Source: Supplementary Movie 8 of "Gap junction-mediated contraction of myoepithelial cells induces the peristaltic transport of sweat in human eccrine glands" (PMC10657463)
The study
The authors isolate eccrine glands from fresh human postoperative skin, stain them live, and film the coiled portion by 3D confocal time-lapse while adding drugs, to study motion of the gland and its myoepithelial and luminal cells.

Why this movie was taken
It tests nicotine, an agonist of nicotinic acetylcholine receptors; companion movies use the cholinergic agonist pilocarpine. Nuclei are stained with Hoechst 33342; the matching figure describes the tissue as secretory duct. Left: original nuclear image. Right: colour-aberration view of the same field, with the starting time point in green and the later time point in magenta; overlap appears white, so green or magenta fringes mark a difference from the start (position or brightness). The methods give 6 mM nicotine added at 10 min, Z slices at 2 µm steps stacked for each time point, 20x objective, 25 °C. Frames are 30 s apart; the printed clock (min:s) runs from 00:30 to 28:30. Scale not stated.

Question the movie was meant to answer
Do the nuclei of the gland change position after nicotine is added, and if so, where and when?

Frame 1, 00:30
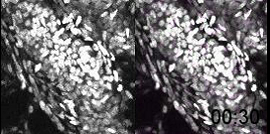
The eccrine coil is at rest here, about nine and a half minutes before nicotine is due. Hoechst marks only nuclei, so cell types have to be inferred from shape and place. The crowded, rounded nuclei filling the broad tubule probably belong mainly to luminal secretory cells. The slender nuclei aligned along its flanks could be myoepithelial cells, which wrap the secretory tubule beneath the luminal cells, or fibroblasts and vessel cells in the surrounding stroma. Because the Z slices are stacked, nuclei from different depths overlap.

In intact skin, sympathetic nerves release acetylcholine, which acts mainly on muscarinic M3 receptors. Calcium then rises in the secretory cells, driving salt and water into the lumen, while myoepithelial cells can contract and brace or squeeze the tubule. Nicotine instead targets nicotinic receptors, best known in sweating for exciting sympathetic nerve endings, which then release acetylcholine. The experiment therefore asks whether this isolated gland, cut off from its nerve supply apart from any surviving terminals, can still be made to move. Nuclei serve as position markers, carried along if cells contract or the tubule shifts.

The comparison view shows nuclei almost entirely coincident with the start, as expected so early. This sets the reference but does not yet establish a stable baseline.

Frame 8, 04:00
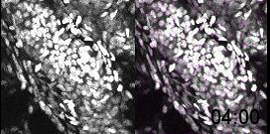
The gland stays still through these three and a half minutes before the drug, which begins to provide the stable baseline that the first frame could not. The luminal-type nuclei and the slender nuclei along the tubule's flanks keep their neighbours and positions to within about a twentieth of a nuclear width, so there is no sign of spontaneous contraction, squeezing or sliding of the tubule on a scale that nuclei sampled every 30 to 60 seconds would reveal.

The comparison view does gain a faint excess of later signal over many nuclei, in both the tubule and the surrounding tissue. It lacks a matching starting-point fringe on the opposite side of each nucleus, so it fits slight brightening better than displacement. Continued Hoechst uptake by living cells or a small focal drift could cause this; neither requires cell activity. Any nicotine response will therefore need to appear as paired, directional fringes that exceed this slow brightening.

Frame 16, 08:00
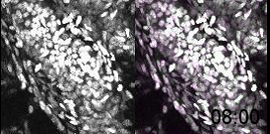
The gland remains at rest, two minutes before nicotine is due. Nuclei within the tubule and the slender nuclei along its flanks keep the same neighbours and spacing, so the baseline now covers seven and a half minutes without visible squeezing, shortening or sliding. If myoepithelial cells are holding any tone, it is steady: a change in their pull should shift nuclei together, and none do. In the companion pilocarpine movie, by contrast, nuclei in another gland are pulled apart and together over similar minutes, so a contraction would show in this kind of view.

The excess of later signal is now clearly one-sided. Dimmer nuclei on the tubule's left side and the neighbouring slender cells are about 5% brighter than at the start, still without a consistent opposite fringe, while the stroma beyond the right flank has barely changed. Because left-side stroma brightens along with left-side gland, continued Hoechst uptake or slow focal drift remains likelier than a gland-specific response. Saturation may hide change in the brightest central nuclei, but it cannot explain the flat right side, where the signal is well below saturation.

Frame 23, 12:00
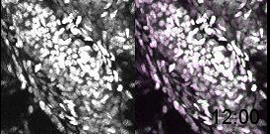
The gland stays still through the scheduled addition of nicotine at 10 min and for the two minutes after it. Luminal-type nuclei keep their packing, and the slender flanking nuclei keep their spacing and alignment, so no contraction of the myoepithelial layer is visible. At 10:30 the whole field, stroma included, shifts by only about 2% of a nuclear width. A shift shared by everything is probably mechanical, perhaps from adding the drug, because contracting cells would move nuclei relative to one another. A small patch low in the tubule brightens at 10:30 and is still brighter at 12:00, without its neighbours shifting. The slow brightening continues in the left side of the gland and the stroma beside it, but hardly on the right, with no change of pace at drug addition.

Nicotinic receptors are ion channels that open within milliseconds and, at millimolar doses, usually desensitise within seconds to minutes. A direct response should therefore come soon after nicotine arrives, although mixing and penetration could delay it. The stillness so far would fit contractile cells without effective nicotinic receptors, and nerve terminals lost or releasing too little acetylcholine, but two minutes cannot settle this. Nuclear positions also cannot exclude calcium signalling or secretion without movement.

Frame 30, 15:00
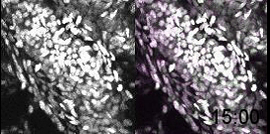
The gland still does not move five minutes after nicotine was due. Luminal-type nuclei keep their packing, the slender flanking nuclei keep their spacing and alignment, and the dark gaps between them neither narrow nor widen, so no shortening or squeezing of the tubule is visible. If nicotine has reached the cells, the time when a fast channel-driven response was most likely is probably passing. This strengthens the case that the contractile cells lack an effective nicotinic input and that any surviving nerve terminals release too little acetylcholine to engage muscarinic receptors. Slow penetration remains possible, and this movie has not yet shown that this gland can contract.

The whole field slips back at 13:00 by a few percent of a nuclear width, gland and stroma together, and the patch low in the tubule has faded by 13:30; the left side also loses a little of its extra brightness. The faint starting-point signal over a few nuclei low in the tubule at 15:00 is absent at 14:30, and a similar speckle appeared at 04:00, before the drug, so it is flicker. These reversible, field-wide changes fit small movements of the sample or focal plane better than a cell response.

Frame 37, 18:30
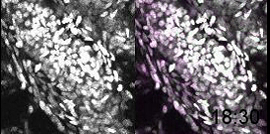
The gland is still motionless eight and a half minutes after nicotine was due. The packed luminal-type nuclei keep their neighbours, the slender flanking nuclei hold their spacing, and the gaps within and beside the tubule stay open, so the myoepithelial layer is neither shortening nor squeezing it.

This longer quiet weakens slow penetration as an explanation. Nicotine is small and membrane-permeant and should cross about 100 µm of tissue within a minute or so, although mixing in the dish could take longer. The indirect route, in which surviving nerve terminals release acetylcholine onto muscarinic receptors, has probably also had time to act. Either the drug is not engaging that route, or its output is too weak to move the cells.

Later signal grows slightly along the tubule's left side and the slender nuclei there, with only sparse starting-point fringes elsewhere. Without shared displacement, this still fits slow focal tilt, perhaps with dye uptake, better than contraction.

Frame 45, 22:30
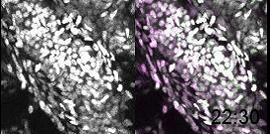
The gland stays still twelve and a half minutes after nicotine was due. The luminal-type nuclei keep their packing, the slender flanking nuclei stay aligned and evenly spaced, and the tubule neither narrows nor shortens. The companion pilocarpine movies show what engaged muscarinic receptors can do to other glands. In one, nuclei move by about half a nuclear width or more and remain displaced at 24 minutes; in another, the coil tightens most about two minutes after the drug, then partly relaxes. Neither a held squeeze nor one that relaxes over minutes is visible here. Myoepithelial cells are therefore probably receiving no effective contractile signal, whether directly or through surviving nerve terminals.

The nuclei also show no obvious shrinkage or fragmentation, so gross drug toxicity is not apparent, although this does not prove the cells can still contract.

Later signal persists along the left flank, now about 12 to 14% above the start, while the stroma beyond the right flank is about 1% below it and shows more starting-point signal from 21:00. Faint starting-point fringes low on the tubule's right side stand out only at 22:30. Neighbouring nuclei do not shift together, so slight focal tilt or flicker remains likelier than cell movement.

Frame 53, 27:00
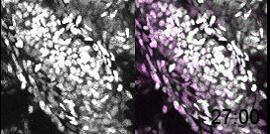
The gland remains still 17 minutes after nicotine was due, so neither a prompt nor a delayed contraction has appeared. The luminal-type nuclei keep their neighbours, the slender flanking nuclei hold their alignment, and the gaps in and beside the tubule stay the same width. The packing also argues against a large, slow change in cell volume. In other work, muscarinic stimulation makes eccrine clear cells lose potassium and chloride and shrink (PMC7125257), and strong shrinkage throughout the tubule could draw nuclei closer together. None is visible here, though modest shrinkage or secretion could escape a nuclear stain.

The starting-point fringes low in the tubule at 22:30 have gone by 23:30 and do not build again, so they were flicker. The slower change is different: the left side of the tubule and the long file of slender nuclei are now about 15 to 19% brighter than at the start, while the stroma beyond the right flank stays about 1% dimmer. A gradient running across gland and stroma alike fits slow focal tilt, or continued dye uptake on one side with slight bleaching on the other, better than myoepithelial pull, which should shift nuclei in pairs of fringes.

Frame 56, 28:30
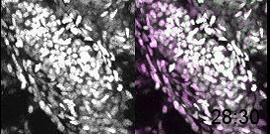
The gland ends the movie as it began, at rest, 18.5 minutes after nicotine was due. Luminal-type nuclei keep their neighbours over the last minute and a half, and the slender flanking nuclei stay aligned. Nuclei lie within about a tenth of a nuclear width of where they started, so the answer here is no visible nicotine-linked displacement anywhere in the tubule. Later signal still marks the left flank without a paired starting-point fringe. Having begun before the drug and built up at about the same average rate before and after it, roughly 0.6% per minute, it probably reflects dye uptake or slow focal drift.

The simplest reading is that nicotinic receptors do not drive contraction here, and that any surviving nerve terminals do not release enough acetylcholine to do so through muscarinic receptors. Tissue identity is a smaller worry than the name suggests: the authors use "secretory duct" for the tubule that carries myoepithelial cells, whereas in other work the true duct has cuboidal basal cells and little nerve wrapping (PMC5479532). A nuclear stain alone cannot confirm which part this is. Without pilocarpine moving this same tubule afterward, its ability to contract remains untested, and secretion without movement would go unseen.

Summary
In intact skin, sympathetic nerves release acetylcholine onto muscarinic receptors, driving secretion in luminal cells and contraction in the myoepithelial cells around the secretory tubule. Nicotine would have to act through nicotinic receptors on gland cells or on surviving nerve endings. Here Hoechst-stained nuclei serve as position markers, and cell types are inferred from shape and place.

The tubule was quiet from 00:30 to 10:00, giving a stable baseline. After nicotine was due at 10:00, the rounded, probably luminal nuclei kept their packing, and the slender flanking nuclei kept their spacing and alignment, through 12:00, 15:00, 22:30 and 28:30. No squeezing, shortening or sliding appeared, early or late. The whole field, stroma included, shifted by a few percent of a nuclear width at 10:30 and back at 13:00, which is probably mechanical.

The only lasting change was brightness. Nuclei on the tubule's left side and in the adjoining slender files gained later signal from about 04:00, reaching about 17 to 21% by 28:30, while the stroma beyond the right flank ended near or just below its starting level. The gain averaged roughly 0.6% per minute both before and after 10:00, so it is probably continued dye uptake or slow focal drift.

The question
No, I saw no nuclear displacement linked to nicotine anywhere in the tubule. Nuclei stayed within about a tenth of a nuclear width of their starting positions. In the companion pilocarpine movie, nuclei of another gland moved by about half a nuclear width or more, with strong paired fringes, so a response of that kind would have been visible. Faint starting-point fringes low in the tubule around 22:30 faded by 23:30 without neighbours shifting.

It only partly answers why. Twitches shorter than the 30 to 60 s between printed times, very small movements and secretion could be missed. Nothing in the frames confirms drug arrival, and this tubule was not shown contracting to pilocarpine. The authors' "secretory duct" means the tubule that carries myoepithelial cells, but nuclei alone cannot confirm it here.

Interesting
First, brightening is graded across the tissue: strongest in the left-side tubule cells and slender nuclei, fading toward the right, where unsaturated stroma does not brighten. Saturation hides change only in the brightest central nuclei. Dye may be reaching less accessible cells, or the focal plane may be tilting; Hoechst is known to penetrate tissue slowly (PMC1977212). I am confident of the pattern but not its cause. A vehicle control with pre-equilibrated dye, unsaturated exposure and separate Z slices would distinguish these.

Second, long files of slender nuclei run parallel to the tubule. The outermost left file stands off across a dark gap, which suggests a vessel or stroma, since in other work vessels run alongside the tubules (PMC5479532); slender nuclei lying against the tubule are better candidates for myoepithelial cells. Their alignment is clear, their identity is not. Staining for α-smooth muscle actin with keratin 14, PDGFRα and CD31 would resolve it, and luminal markers would distinguish coil from duct.

Third, the tubule shows no spontaneous movement across 28 minutes. This could mean steady tone or relaxation, or less likely absent contractile cells; I am confident of the quiet at this sampling, not of its cause. Faster calcium imaging, then pilocarpine on the same tubule, with atropine to block its effect, would test this.

